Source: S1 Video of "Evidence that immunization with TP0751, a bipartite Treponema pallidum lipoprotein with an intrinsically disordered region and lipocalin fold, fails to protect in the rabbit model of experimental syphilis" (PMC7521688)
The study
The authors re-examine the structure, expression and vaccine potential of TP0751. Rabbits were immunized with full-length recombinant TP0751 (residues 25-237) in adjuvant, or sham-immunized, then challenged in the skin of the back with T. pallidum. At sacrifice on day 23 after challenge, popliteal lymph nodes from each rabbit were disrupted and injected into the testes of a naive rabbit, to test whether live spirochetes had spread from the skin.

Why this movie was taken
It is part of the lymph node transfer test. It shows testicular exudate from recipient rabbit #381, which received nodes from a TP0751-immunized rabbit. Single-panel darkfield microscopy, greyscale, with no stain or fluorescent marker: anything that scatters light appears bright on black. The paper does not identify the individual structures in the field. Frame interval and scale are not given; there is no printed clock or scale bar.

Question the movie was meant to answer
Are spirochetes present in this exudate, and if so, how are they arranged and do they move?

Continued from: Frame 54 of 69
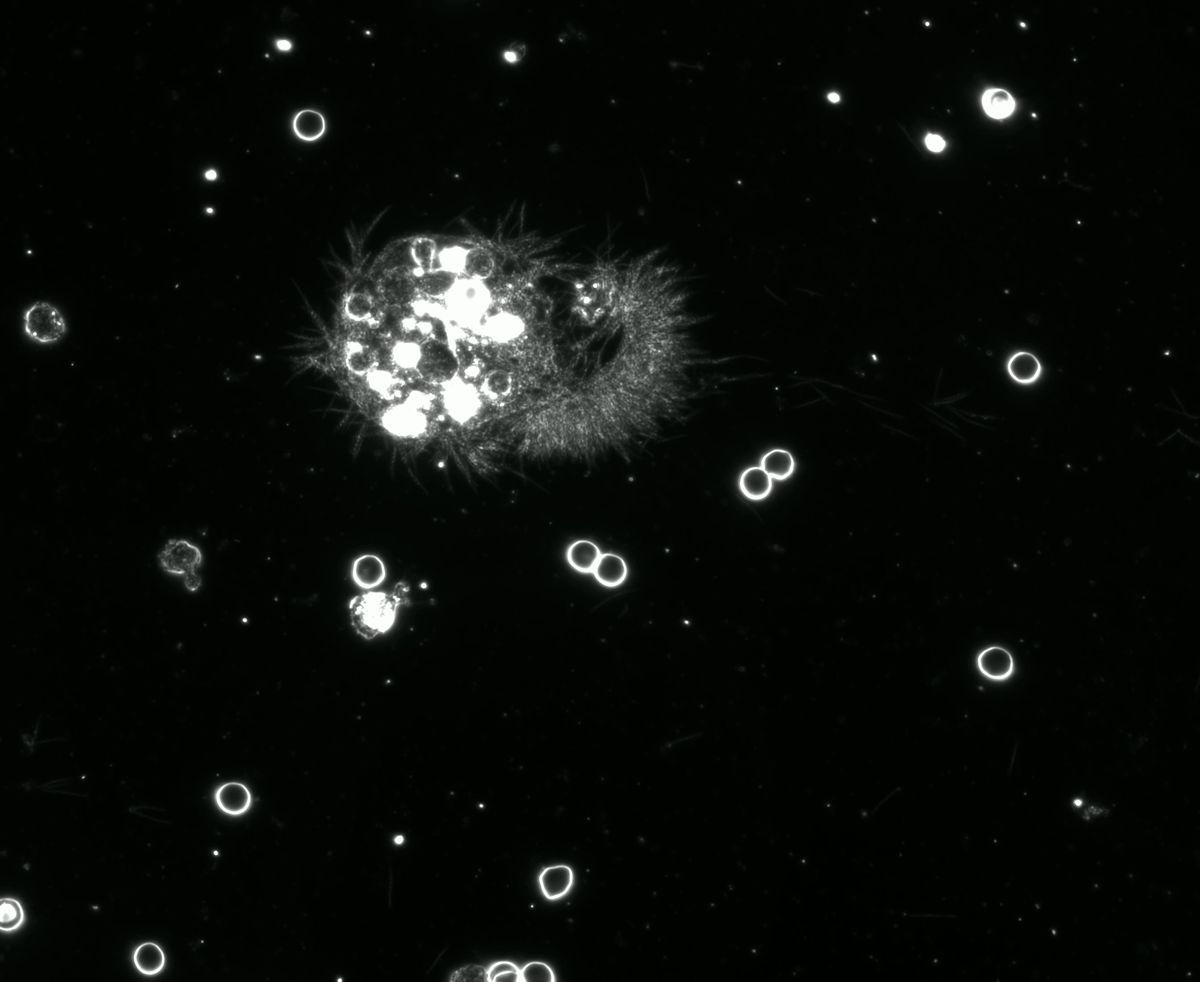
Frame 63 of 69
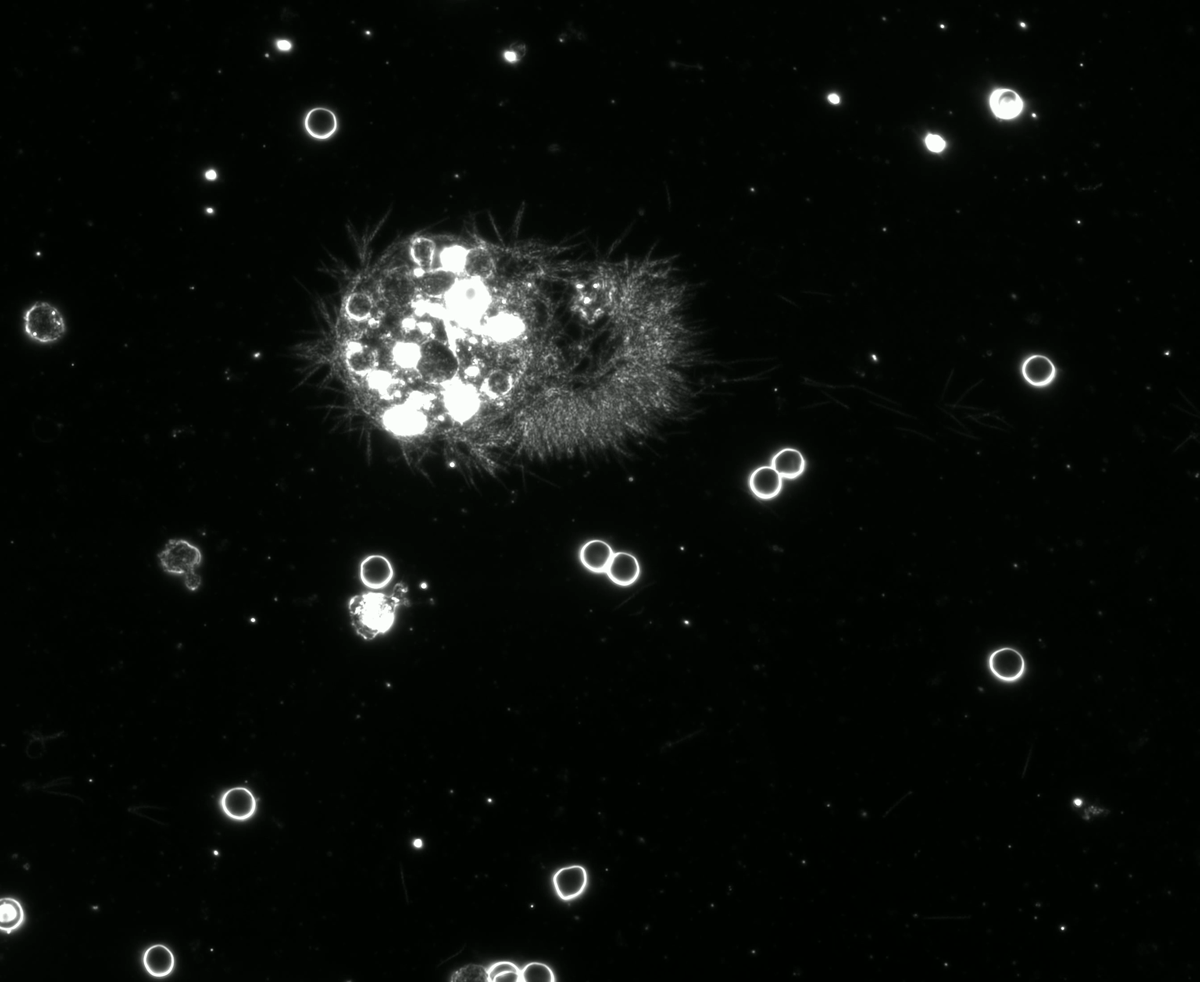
The spirochete-like filaments stay tethered and the weave they form proves reversible: in the fringed lobe, the dark cleft that had opened narrows and blurs as fine strands cross it again. The neighbouring core stays equally sharp, so flexible organisms sliding and bending past one another explain this better than a focus shift. At the downstream edge, one projecting filament now extends farther and angles away from the flow axis while its base stays put, and the glass-bound filament remains in place, nearly straight.

The upstream tangle gives the strongest sign of flexibility. As it drifts, its compact knot opens and one strand sweeps out into a ring about half a red-cell diameter across. Thermal motion alone would hardly curl a stiff filament this tightly, so a treponeme held in a self-tangle, unwinding by flagella or elastic recoil, is more likely, though turning of the tangle in the flow contributes to what is seen.

The particle beside the lower tuft moves on again after its stall, so any hold by the filaments was temporary. Red cells drift 0.2-0.45 diameter. The linked spray travels with them, its upper filaments swinging more upright, which flexing or shear could cause. One free filament outpaces nearby red cells, but it moves downstream like the faster particles; faster fluid farther from the glass explains this without swimming.

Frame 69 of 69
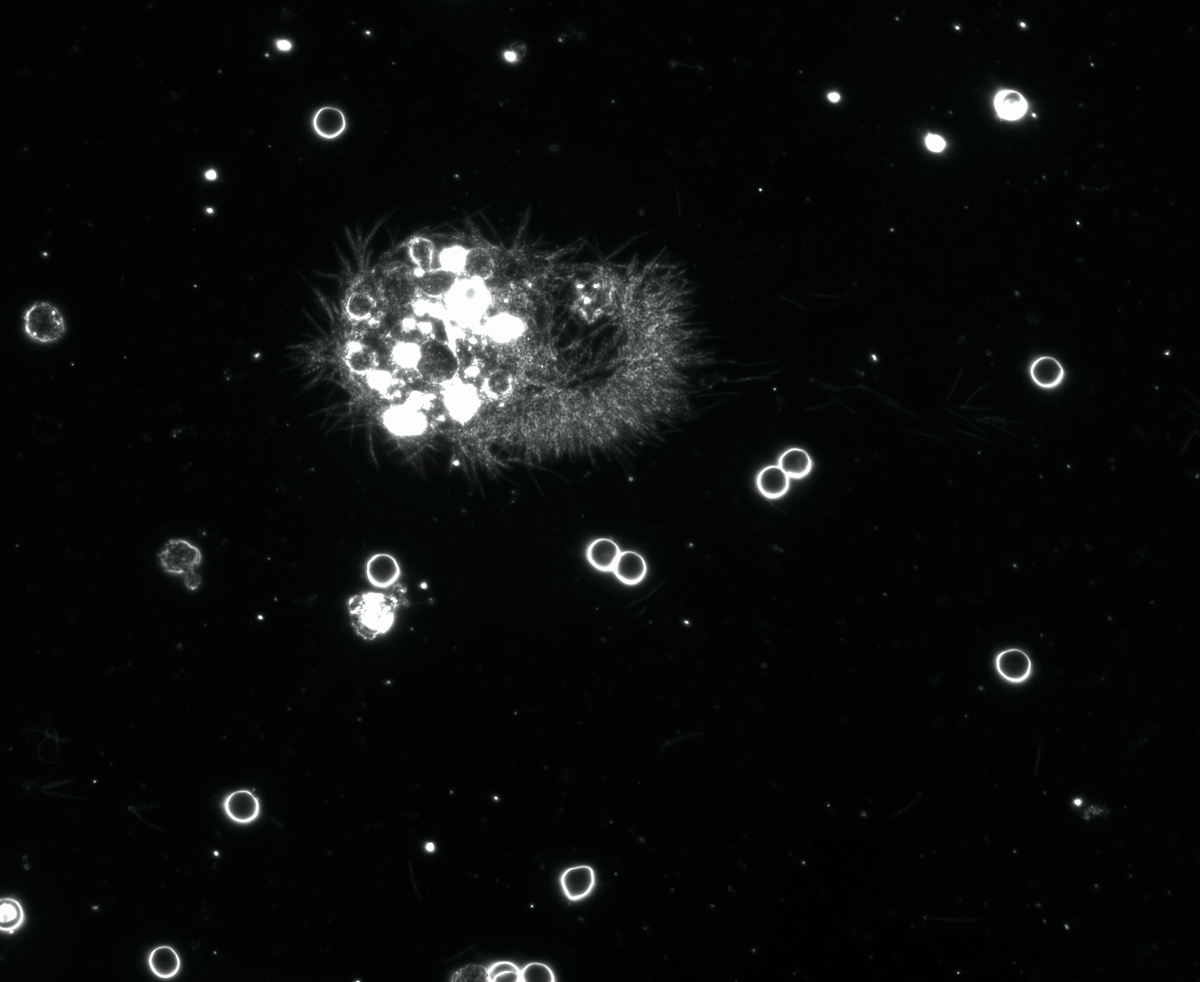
The spirochete-like filaments end the movie as they began, tethered and flexing without clear directed swimming. In the fringed lobe, the dark cleft reopens and crossing strands reappear. The granular core beside it stays equally sharp, so rearrangement of a flexible weave explains this at least as well as a focus shift. Tufts on the upstream side and beneath the granular lobe change their spread again while their bases hold. In the drifting upstream tangle, the ring opens still wider, so its strand is uncurling.

Most red cells drift about 0.2-0.25 diameter over this shorter stretch, so the flow has hardly slowed. The one beside the blebbing cell now keeps pace with them, so its earlier lag was probably a passing contact, not lasting adhesion. Free filaments and the linked spray still move downstream, which needs only flow.

Form, dense attachment and repeated bending make *T. pallidum* the likeliest identity, although Brownian motion remains possible. If so, viable spirochetes probably reached the donor's nodes despite TP0751 immunization; one recipient cannot show whether immunization reduced their number.

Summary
The exudate carries slender, spirochete-like filaments in three states: densely tethered to a host-cell clump, stuck to the glass singly or in small groups with a shared base, and free or linked in the fluid. At frame 1, sparse tufts surround the clump's granular lobe and a dense fringe covers the other. Times are frame numbers because the interval is unknown.

From frame 10, tethered filaments splay and regather while their bases hold. A glass-bound filament bends repeatedly in frames 10-28 and is straighter by frames 45-63. Gaps crossed by strands are present in the fringed lobe from the start and keep rearranging, with a cleft widening by 54, narrowing at 63 and reopening by 69 while the neighbouring core stays sharp. A tangle drifting in from upstream carries a ring-shaped strand by frame 37, and its knot opens into a wider ring between 57 and 69. This fits flexible treponemes bent by periplasmic flagella, though Brownian motion could contribute.

The fluid supplies nearly all net travel. By frame 69, most red cells have drifted about 2.6-3.5 diameters and some particles over four; the flow quickens briefly near frames 40-46. In the same stretch, the chain downstream of the fringe parts from the fringe's projecting filaments. The linked spray travels with the flow, changing shape most clearly from 41 onward. No filament clearly swims or divides.

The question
The movie answers the question partly. Filaments with spirochete-like form are clearly present, and their arrangement is clear from frame 1 onward: tufts, a dense fringe, loosely linked groups and single filaments. In culture, *T. pallidum* attaches to epithelial cells by one pole with the other free (PMC13720188), which the tufts resemble. They move locally, as repeated bending at fixed bases in frames 10-69 shows; drift alone explains this poorly. Directed swimming is not shown, since free filaments follow the flow. Corkscrew rotation is not resolved, so active motility is likely but unproven.

Darkfield form alone cannot confirm *T. pallidum*. If that identity is right, the movie supports spread to the donor's nodes despite immunization, but it cannot measure any reduction in number. An earlier study reported no orchitis in recipients of nodes from Tp0751-immunized rabbits, and no treponemes in the two checked by darkfield (PMC5296639).

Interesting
1. The filaments are unevenly distributed: dense on one lobe, sparse on the other, with none evident as attached to the red cells. Attachment may depend on host-cell type or exposed matrix, or one lobe may be seen at a different depth. I am confident of the pattern, not the cause. Antibody labelling of treponemes, host cells and fibronectin, with optical sections, would test this.

2. Filaments that overlap the fringe's projecting tips early on are separated from them by a visible gap from about frame 40, as the flow quickens. This may be drag pulling apart loosely joined bacteria, which could disperse them in groups; or free filaments may simply have been drifting past. I am confident of the gap, but not that they were joined. Imaging in depth, with controlled flow pulses, would help.

3. The bright blebbing cell becomes rounder and more knobbly, and its projection shrinks between frames 1 and 69, although few filaments are evident on it. It may be a dying cell or an active leukocyte. I am fairly sure of the change, unsure of its meaning. Annexin V, a viability dye and leukocyte markers would distinguish these, with uninfected exudate as control.

